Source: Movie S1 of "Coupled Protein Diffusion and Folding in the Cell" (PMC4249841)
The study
The authors measure how fluorescently labelled proteins diffuse in the cytoplasm of living U2OS human bone cancer cells. They use FLIP: a focused laser bleaches one small spot while the whole cell is imaged over time, and the images are compared with diffusion models.

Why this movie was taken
It is the example FLIP measurement, with GFP as a stable, folded reference protein. One cell is shown, by epifluorescence; green is GFP, and brightness is its fluorescence intensity (greyscale data displayed green). A 440 nm laser (spot about 4 µm) and a 470 nm imaging LED were switched on alternately; snapshots were taken with only the LED on, one every 10 s (20 frames, about 190 s). Temperature is probably 22°C. Pixels outside the cell and inside the nucleus were set to zero, so the black area inside the cell is a mask over the nucleus. The bleaching spot's position is not stated. No scale bar; pixel size is given as 0.85 µm for the recorded images.

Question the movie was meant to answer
How does GFP fluorescence across the cytoplasm change over time during bleaching at one spot, and does it differ between places?

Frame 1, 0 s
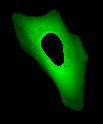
This spread U2OS cell is filled with free GFP, a folded, roughly 27 kDa protein with no known binding partners there, so it should wander the cytosol by Brownian motion, slowed by crowding and by obstacles such as organelles and cytoskeleton. In other mammalian cells GFP diffuses at roughly 10-30 µm²/s, enough to cross tens of micrometres within tens of seconds. GFP this small also leaks through nuclear pores, so the masked nucleus is probably a hidden reservoir exchanging with the cytoplasm.

FLIP turns one small spot into a sink: molecules that wander in are bleached irreversibly, and the rest of the cell dims as fast as diffusion delivers its GFP there. Resupply by new synthesis should be negligible over 190 s.

At this point the cytoplasm still holds ample fluorescent GFP, with no obvious bleached hollow to reveal the spot. Signal is strongest around the nucleus, especially just beyond its narrow end, and fades toward the thin lobes and corners. Since epifluorescence sums light through the cell's depth, this gradient mostly reports thickness, probably not concentration, and the crisp bright rim may include nuclear GFP at the mask's edge. Each region's later loss should therefore be judged against its own starting brightness.

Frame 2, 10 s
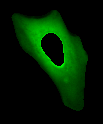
The laser sink is now draining GFP from the lobe beyond the narrow end of the nucleus, and diffusion has not yet levelled the loss across the cell. Cytoplasm there has lost roughly half its signal, including what was the brightest region, while the lobe's tip has lost just over a quarter and the cytoplasm past the broad end of the nucleus about a tenth. Thickness cannot explain so local a drop. The loss is deepest, above half, in a ring around a faint patch about 12 µm beyond the nuclear tip and shallower in every direction away from it, which places the sink there. At typical GFP mobility, 10 s of diffusion covers about 20-35 µm, less than this cell's length, and the nucleus leaves only side corridors for resupply.

The patch itself, about 4 µm across like the laser spot, stands above its depleted surroundings; it is probably residual laser-excited light, though poorly exchanging material is possible.

The rim at the nucleus's narrow end now stands out beside depleted cytoplasm, consistent with nuclear GFP escaping slowly through the pores. The cell has also shifted about 1 µm toward the lobe relative to the fixed masks, probably exposing a sliver of nucleus there and darkening the concave margin past the broad end, so part of that margin's loss is not bleaching.

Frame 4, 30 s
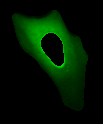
GFP is now draining along a cell-long gradient. The lobe beyond the narrow end of the nucleus has lost roughly half of what it still had at 10 s, while the cytoplasm past the broad end has dimmed by only about a tenth. The lobe's tip is a dead end whose own GFP diffuses into the sink, and little fresh GFP gets past the sink to replace it. Cytoplasm behind the nucleus must instead feed the sink through the corridors on either side; both drain at rates between those of the two ends, the wider flank by about 30% and the narrower one by just under 20% since 10 s.

The nuclear rim stays bright as the adjacent cytoplasm darkens, strengthening the case for a nuclear pool that leaks slowly; in HeLa cells, bleached nuclear EGFP returned to its original distribution within 5 minutes (PMC2843706).

The patch noted at 10 s is almost gone by 20 s, and at 30 s the same place is slightly darker than its surroundings, as the sink's centre should be. Brief laser excitation therefore explains the patch better than poorly exchanging material, which the laser should bleach first. Two small specks near the nuclear tip keep nearly the same excess brightness as the cytosol around them fades, so they are probably vesicle-bound or autofluorescent material that does not exchange with free GFP.

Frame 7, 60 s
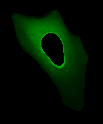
The cytoplasm past the broad end of the nucleus has now become the main supplier of the sink. It has lost roughly a quarter of its signal since 30 s, against about a tenth between 10 and 30 s; its loss per 10 s rose from about 5% at 20 s to nearly 9% by 50 s. That acceleration is what diffusion predicts: the depletion must first spread along the side corridors before distant GFP flows down a steep gradient. The near lobe loses a similar or slightly larger fraction, but holds so little GFP that most of the absolute loss is now from beyond it. The dimming keeps its gradient, so bleaching still outpaces mixing along the cell. Weak bleaching by the imaging LED could add a small uniform loss, but not this gradient.

The patch in the lobe flickers: it returns at exactly the same place at 40 s and faintly at 60 s, and is absent at 50 s. Free GFP gathering there could not do this, but laser light carried over into some snapshots could, and it marks the bleaching spot.

The rim dims more slowly than the cytosol and now stands out even at the broad end. Thickness alone would keep that ratio constant, so this supports a slowly leaking nuclear pool. The specks by the nuclear tip keep their excess brightness, still apparently not exchanging with free GFP.

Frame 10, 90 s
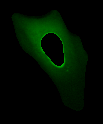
GFP loss is settling into a shared, cell-wide decline. The cytoplasm past the broad end of the nucleus loses roughly another fifth to a quarter of its signal, much as in the previous half-minute, while the near lobe's fractional loss has slowed to something similar. The far side has stayed a little over four times as bright as the lobe since 40 s. Diffusion toward a sink predicts this: once depletion has reached the far end, the concentration profile keeps its shape and the whole cytoplasm drains together, at a pace set by transport along the cell and by the bleaching rate. Mixing has not caught up with bleaching. Part of the lobe's apparent slowing could be autofluorescence or camera background, which matters more as GFP runs low.

The nuclear rim keeps dimming at about 15% per half-minute, still less than the cytosol beside it, as expected if nuclear GFP is leaking out through the pores. It probably adds a small, slow supply to the sink, though the mask hides the nuclear pool itself. The specks near the nuclear tip have kept a nearly constant excess since 20 s while the cytosol around them halved, so they hold little GFP that can exchange.

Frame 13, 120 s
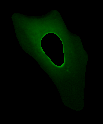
The cytoplasm keeps draining as one connected pool: over this half-minute GFP past the broad end of the nucleus falls by roughly another fifth, in fairly even steps. The near lobe loses less, about a seventh, and its tip less than a tenth. The raw profile is therefore starting to flatten. A constant background under the lobe's small remainder would produce this even while GFP keeps its gradient, so it does not show that mixing has caught up with bleaching. Distant GFP is still limited by its journey around the nucleus to the sink.

The far side's loss implies a decay time of roughly two minutes. Free diffusion at 10-30 µm²/s over several tens of micrometres could plausibly give that pace, so nothing here requires GFP to bind or stick, though bleaching rate, imaging-light bleaching and nuclear leakage also shape it.

The nuclear rim dims too but stays well above the adjacent cytosol, as expected if nuclear GFP lags behind. The specks near the nuclear tip are slightly weaker, having lost perhaps a fifth of their excess, yet fade far less than the cytosol; slow bleaching by the imaging light could account for that.

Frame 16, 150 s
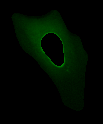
The far cytoplasm is still feeding the sink, but its decline is slowing, and the lobe where GFP is bleached is approaching a floor. Past the broad end of the nucleus, GFP falls by about a sixth in gradual steps, so its decay time has lengthened from roughly two minutes to nearly three. The near lobe loses only about a twelfth. If its signal were all mobile GFP, balanced between arrival and bleaching, it should fall along with its shrinking supply. Much of what remains there is therefore probably not GFP: the strip at the concave margin past the broad end, apparently vacated when the cell shifted at the start, now reads about as bright as the lobe's tip, which points to camera background or stray light, with flavin autofluorescence also possible. The same floor would make the far side's decline look slower, and GFP leaking from the nucleus could slow it too.

At the broad end the nuclear rim still loses a smaller fraction than the cytosol, as expected for a lagging nuclear pool; near the tip and along the sides the two now fall together. The specks near the tip stay in place with most of their excess brightness.

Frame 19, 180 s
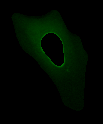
The far cytoplasm is still giving up GFP to the sink, losing about a seventh in small, even steps. The near lobe darkens by under a tenth, supporting a floor of non-exchanging signal beneath a small mobile remainder; the bleaching spot itself stays very slightly darker than its surroundings, so some mobile GFP is probably still arriving there. A gradient along the cell survives even after three minutes, so diffusion around the nucleus has never fully equalised the cytosol against continued bleaching. The early delay and different starting losses are the clearest sign of this; the late distant decline could also include some bleaching by the imaging light.

The nuclear rim now dims by about the same fraction as the adjacent cytosol, and slightly faster at the tip, yet stays brighter. A nuclear pool leaking through pores would do this once its outflow settles into step with the draining cytoplasm, but the rim is too thin, and the nucleus too thoroughly masked, to measure that exchange. One speck near the nuclear tip keeps most of its excess, while its neighbour has fallen to roughly half. They may differ in content or drift slightly out of focus; neither fades as the free GFP around them has.

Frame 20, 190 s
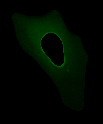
The cytoplasm keeps losing GFP at the slow pace of the last half-minute. In these last 10 s, the region past the broad end of the nucleus dims by about 5%, slower than the 8% a two-minute decay would give, while the near lobe shows no clear change and is close to its floor. The nuclear rim fades slightly but stays above the adjacent cytosol, still consistent with a lagging nuclear pool.

By the end, the far side keeps about a quarter of its starting signal and the cytoplasm around the bleaching spot about a tenth, so GFP loss did differ between places: early and steep near the sink, delayed and then gradually slowing behind the nucleus. That pattern fits freely mobile GFP whose delivery is limited by distance and by the route around the nucleus. Because thickness, the non-exchanging floor and imaging-light bleaching also shape the signal, extracting a diffusion coefficient needs a model of this cell's geometry, and brightness alone cannot supply it.

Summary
This U2OS cell's cytoplasm behaves as one connected pool of mobile GFP, drained at one place and mixed by diffusion. The laser bleaches molecules irreversibly; synthesis is presumably too slow to replace them, so each region dims as its GFP reaches the sink.

At 0 s the signal was strongest around the nucleus, probably because the cell is thickest there. By 10 s the lobe beyond the nucleus's narrow end had lost about half its signal, most deeply around a laser-sized patch about 12 µm from the nuclear tip. By 30 s it had lost roughly three quarters, while cytoplasm past the broad end had lost about a fifth. Far-side loss accelerated from about 5% to nearly 9% per 10 s between 20 and 50 s, as expected once depletion spread through the corridors beside the nucleus. From 60 s the far side declined steadily, with a decay time near two minutes that lengthened beyond three by the end, while the lobe approached a floor by 150 s. The nuclear rim stayed brighter than adjacent cytosol throughout.

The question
GFP fluorescence falls throughout the cytoplasm, and the loss clearly differs between places. Near the sink it is immediate and steep (0 to 30 s); past the nucleus's broad end it is delayed, then steady and finally slowing (30 to 190 s). The 30 s frame shows this best: the lobe, brightest at 0 s, is now darker than the far side. Fixed thickness differences cannot cause that reversal. By 190 s about a quarter of the signal remains on the far side and a tenth around the spot.

The movie therefore answers the question clearly in qualitative terms. It answers only partly why: delivery limited by diffusion fits, but imaging-light bleaching, nuclear leakage and background are not separated. A diffusion coefficient requires modelling; in another FLIP study, such modelling gave about 16 µm²/s for GFP (PMC5780497).

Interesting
The bleaching spot shows itself. A 4 µm patch appears at 10 s, is almost gone at 20 s, returns at 40 and faintly at 60 s, and is otherwise a shallow hollow. Laser light carried over into some snapshots is the likeliest cause, since free GFP could not come and go at one fixed place. I am confident of the location, less so of the cause; the laser shutter timing would settle it.

The nuclear rim outlasts neighbouring cytosol: near the tip it goes from about equal at 0 s to three times as bright by 90 s, then falls roughly in step. Nuclear GFP may leak slowly through pores and resupply the cytoplasm. I am moderately confident; a roughly 1 µm shift of the cell against the fixed mask in the first 10 s probably exposed some nucleus, and blurred nuclear light contributes. Unmasked confocal FLIP, comparing GFP with a larger GFP multimer that crosses pores poorly, would test this.

Two small specks near the nuclear tip emerge from 10 s as cytosolic GFP fades and hold a nearly constant excess to 90 s while the cytosol around them halves; one keeps most of it to 190 s. They could be lysosomes or other vesicles with autofluorescent or enclosed material. Limited exchange is likely, identity uncertain. Lysosomal markers, untransfected cells and spectral imaging would help.

The lobe almost stops dimming after about 150 s while its supply still falls. A strip of margin apparently vacated by the cell ends about as bright as the lobe's tip, so camera background or stray light probably makes up much of the remainder, with flavin autofluorescence or a little mobile GFP besides. I am fairly confident that a floor exists, less so of its source. Longer bleaching, untransfected cells, cell-free background and an LED-only control would separate these contributions.

